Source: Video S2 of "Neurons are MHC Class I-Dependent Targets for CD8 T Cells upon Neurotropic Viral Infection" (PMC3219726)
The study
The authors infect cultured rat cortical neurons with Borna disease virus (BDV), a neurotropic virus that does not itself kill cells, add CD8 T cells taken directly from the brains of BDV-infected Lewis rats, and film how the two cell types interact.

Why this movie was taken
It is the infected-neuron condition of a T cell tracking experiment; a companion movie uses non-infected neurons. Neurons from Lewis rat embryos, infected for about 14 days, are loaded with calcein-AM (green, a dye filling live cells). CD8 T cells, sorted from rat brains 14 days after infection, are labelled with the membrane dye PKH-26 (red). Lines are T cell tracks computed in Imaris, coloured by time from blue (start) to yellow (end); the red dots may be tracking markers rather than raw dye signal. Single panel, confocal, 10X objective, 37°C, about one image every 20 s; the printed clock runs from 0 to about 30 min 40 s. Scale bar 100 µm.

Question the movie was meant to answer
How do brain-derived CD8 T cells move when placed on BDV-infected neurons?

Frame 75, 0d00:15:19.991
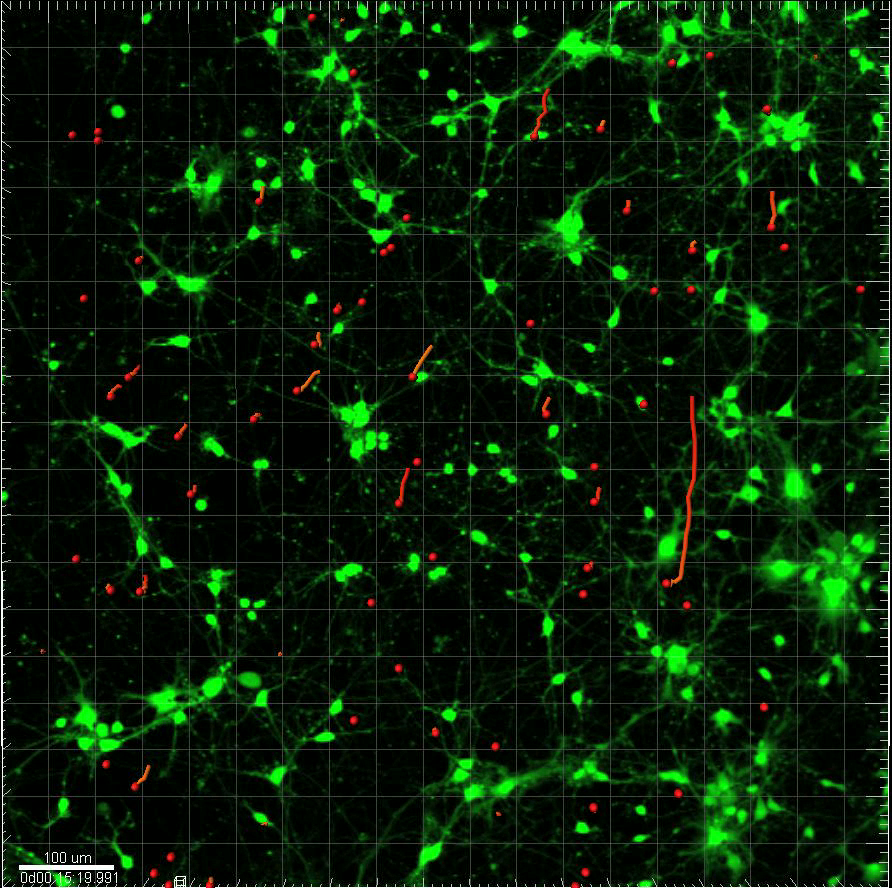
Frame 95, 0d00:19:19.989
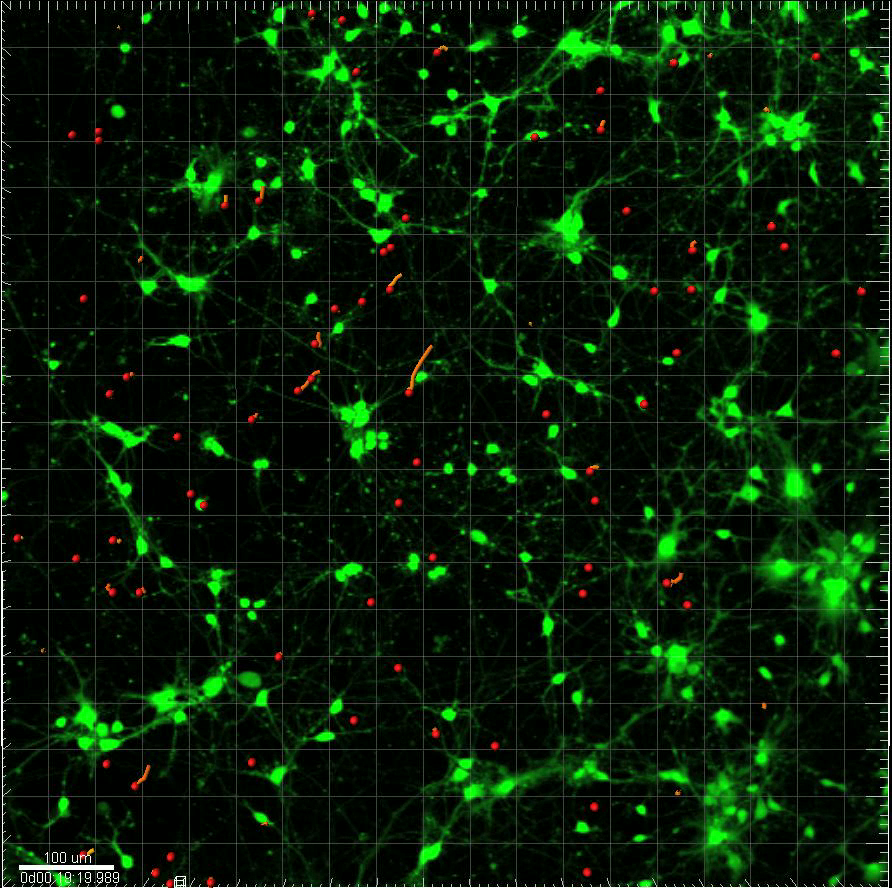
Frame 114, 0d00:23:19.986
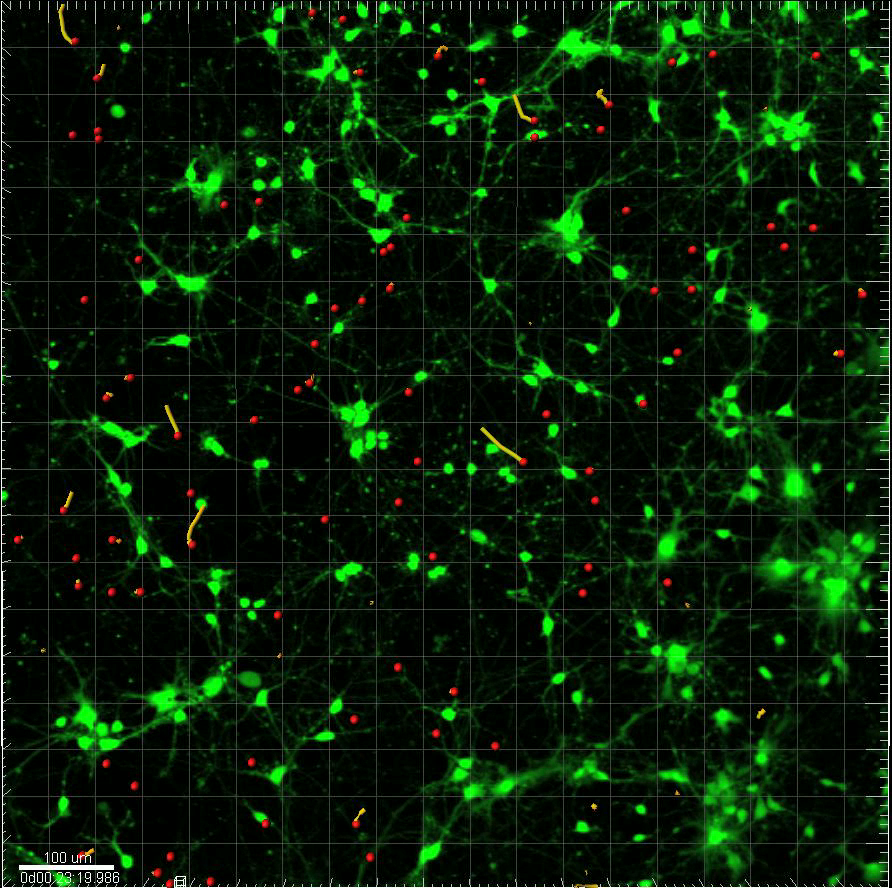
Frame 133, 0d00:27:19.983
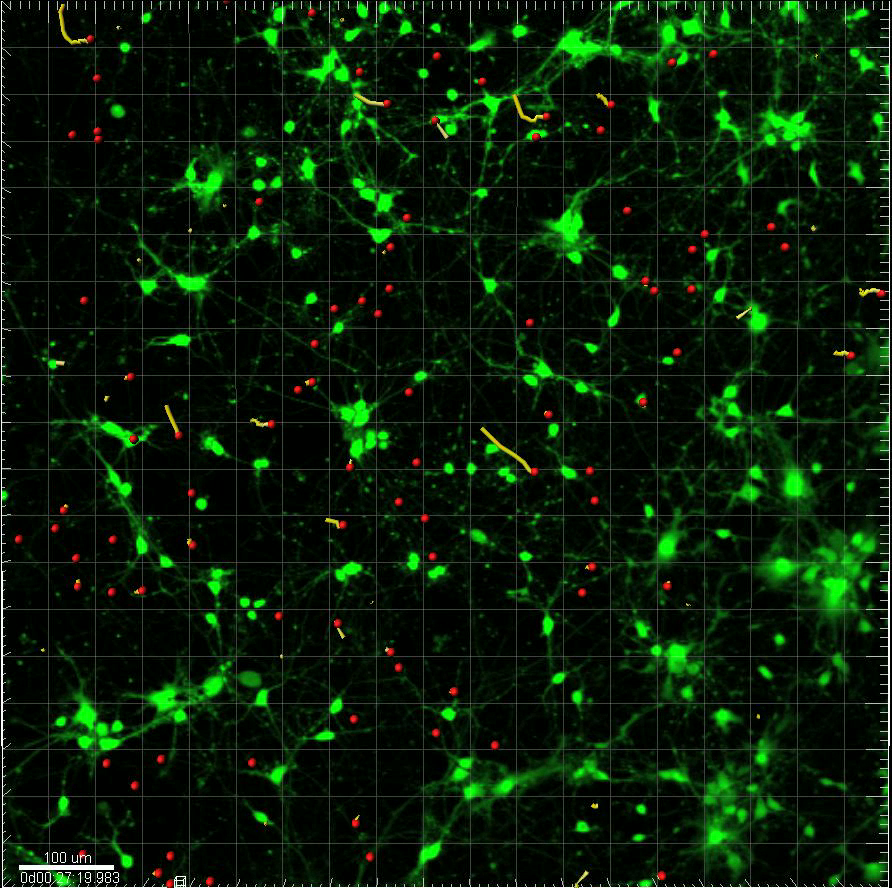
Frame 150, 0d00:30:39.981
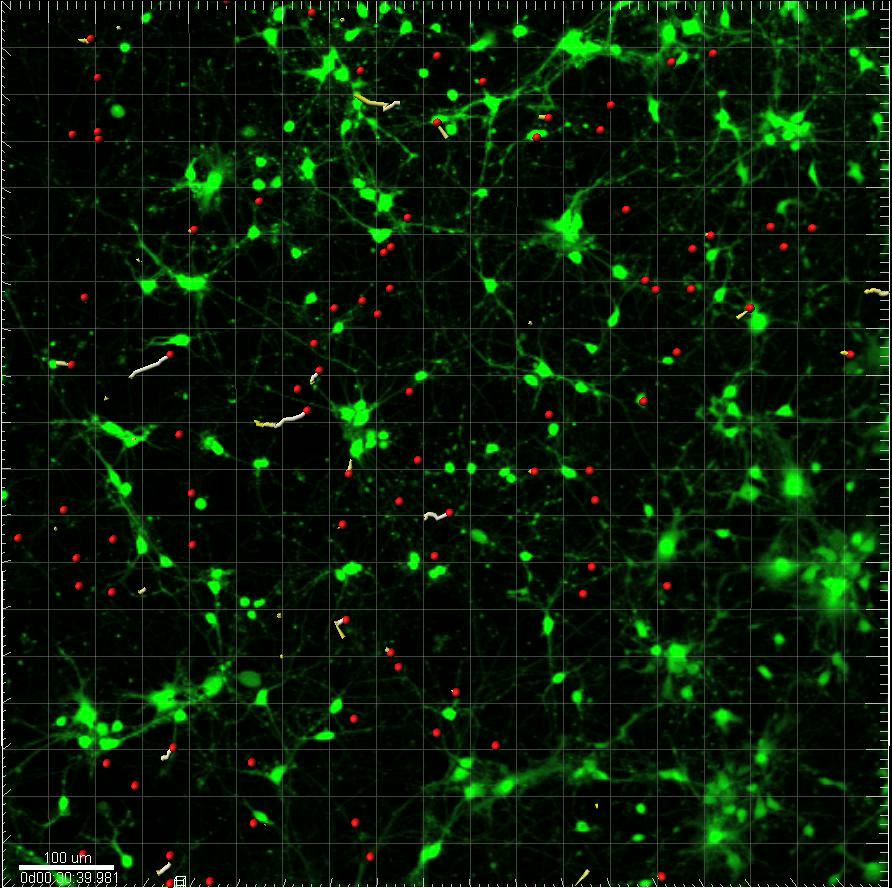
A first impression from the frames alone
Distant T cells bend the same way at nearly the same time, within a shared heading that turns through the movie. Seen: early tracks run mostly one way (frames 17-56), later ones slant to one side (frames 69-103), and after about frame 111 newcomers slant or run the other way. Around frames 107-120 two widely separated new T cells each run down the field and then bend sideways in the same sense, making two similar hooked tracks. The midfield newcomer moves obliquely in a compatible direction. The neurons stay still. Inference: a field-wide influence sets direction, most likely thermal or settling flow on weakly gripping cells. A turning chemokine gradient is less likely but not excluded. This matters because track length and straightness would then partly measure flow and grip, and not only T cell search behaviour.

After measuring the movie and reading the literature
Fast T cells share a turning direction
In a film of T cells landing on infected neurons, most of the faster movements point the same way at the same time across almost a millimetre, and this shared direction turns over minutes, which looks more like cells carried by moving fluid than cells steering themselves, although fluid flow was never tested directly.

No test of flow itself is possible with these movies: there are no beads or fixed cells. What can be tested is whether T cells share a direction, and they do.

Two newcomers about 480 µm apart run down the field, swing right within 20-40 s of each other around frames 109-113, and stop. Of seven moving tracks that began in frames 101-122, two make the full hook, six end to the right and down, and one goes up. Across the movie, steps of at least 9 µm/min in cells over 200 µm apart agree (mean cosine 0.72 over 743 pairs; random 0.00±0.05), with no decay at longer distance. Shuffling when cells moved lowers this to 0.38±0.05, so timing is shared beyond a fixed bias. The heading goes from down, to down-left, to right. Of 203 such steps 80% lie within 45 degrees of distant cells, and all 37 above 20 µm/min, though these come from fewer cells. Agreement is weak in frames 74-86. A direct turn test had four pairs and showed nothing. These steps are only 4% of steps and 29% of total path.

Both other field-scale movies share headings. On non-infected neurons (S1) the timing is shared too (0.45 against 0.10±0.02) and turns are correlated (r=0.74, 182 pairs). With lymph-node cells (S3) heading is shared but shared timing is not established (p=0.08; turn r=0.28).

Medium carrying loosely held newcomers is the best inference. Agreement rises with speed in all three movies, mean speed falls after arrival, and the neurons stay still. The fastest steps exceed crawling, but steps over 25 µm/min are few (0.8-7.7%). Some 18-24% of the faster steps are unaligned, so independent motion is likely also present, and S3 cells keep moving for longer. A turning gradient, or crawling biased by flow, is less likely but not excluded for slower steps.

The paper plots these tracks in Fig 3A,B and speeds up to about 200 µm/min in 3C, and reads them as mobility; the passages read mention no flow or shared-heading check. Detecting drift from shared headings is established (PMC4334969; PMC10079262); this is a new instance.

Does it touch the conclusion that infection arrests T cells? Undecided. Late S1 markers are as still as S2 ones (93-99% against 91-95% under 5 µm in 3 min). But early S1 is more mobile, some markers were lost, and landing-phase medians do not differ (3.9 and 4.1 µm/min) although means do. One movie per condition cannot settle it. Beads in the same wells, or scoring only settled cells, would.

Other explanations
Turning chemokine gradient (4%): predicts a shared heading. Against: the shared heading turns within minutes over ~0.9 mm (inference: too fast for diffusion), it is also seen in S1 without infected neurons, and cells stop. Not directly tested.
Flow-guided active crawling, or flow plus crawling (6%): fits slow aligned steps; not the fastest. Cannot be separated without cell shape or beads.
Tracking or display artefact (2%): mid-S1 red tails contaminate my ball detector, and two mid-S1 windows gave no valid resultant. S1 epochs free of them still give cosine 0.53 and 0.70, and 0.72 and 0.91 for steps over 20 µm/min; the drawn ribbons, which do not depend on my linking, are parallel in S1 (axial R 0.70 for 25 ribbons, 0.82 for 18). That ribbon measure also gave 0.34 for 6 ribbons in S2 frame 150, where tails from several minutes overlap.
Stage or focus drift (<1%): ~4 px total, removed.
Chance pair of hooks (<1%): field-wide test in S2.

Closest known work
PMC4334969 (opened at keyword passages), nearest: CD8 T cell tracks in lymph nodes; a directional order parameter detects global drift from many cells sharing a heading. Same: the test idea and kind of artefact. Differs: intravital imaging. Left as new: the demonstration in this BDV neuron assay, with a shared heading that turns, including in its control movie.
PMC10079262, celltrackR (opened): drift detection/correction and angle analyses; tool only.
PMC8100528 (opened at keyword passages): human CD8 T cells on astrocytes and neurons; only z-drift control in the passages shown.
PMC11999694 (not opened; abstract): tracking under deliberate flow.

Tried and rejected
Chance pair of hooks and stage drift: rejected. Fixed bias alone: rejected in S2 and S1, not in S3. S2 turn correlation: 4 pairs, r=-0.15, uninformative. Script failed on a library argument. Whole-movie track means (S1 4.3, S2 2.8, S3 7.6 µm/min; medians 2.1, 2.3, 2.7) are not used to rebut the paper's 15.27: my linker breaks fast tracks, red tails contaminate mid-S1, and theirs pools many movies. S6/S7: too few cells. The tool budget was spent at a check, so no further test was run for this revision.

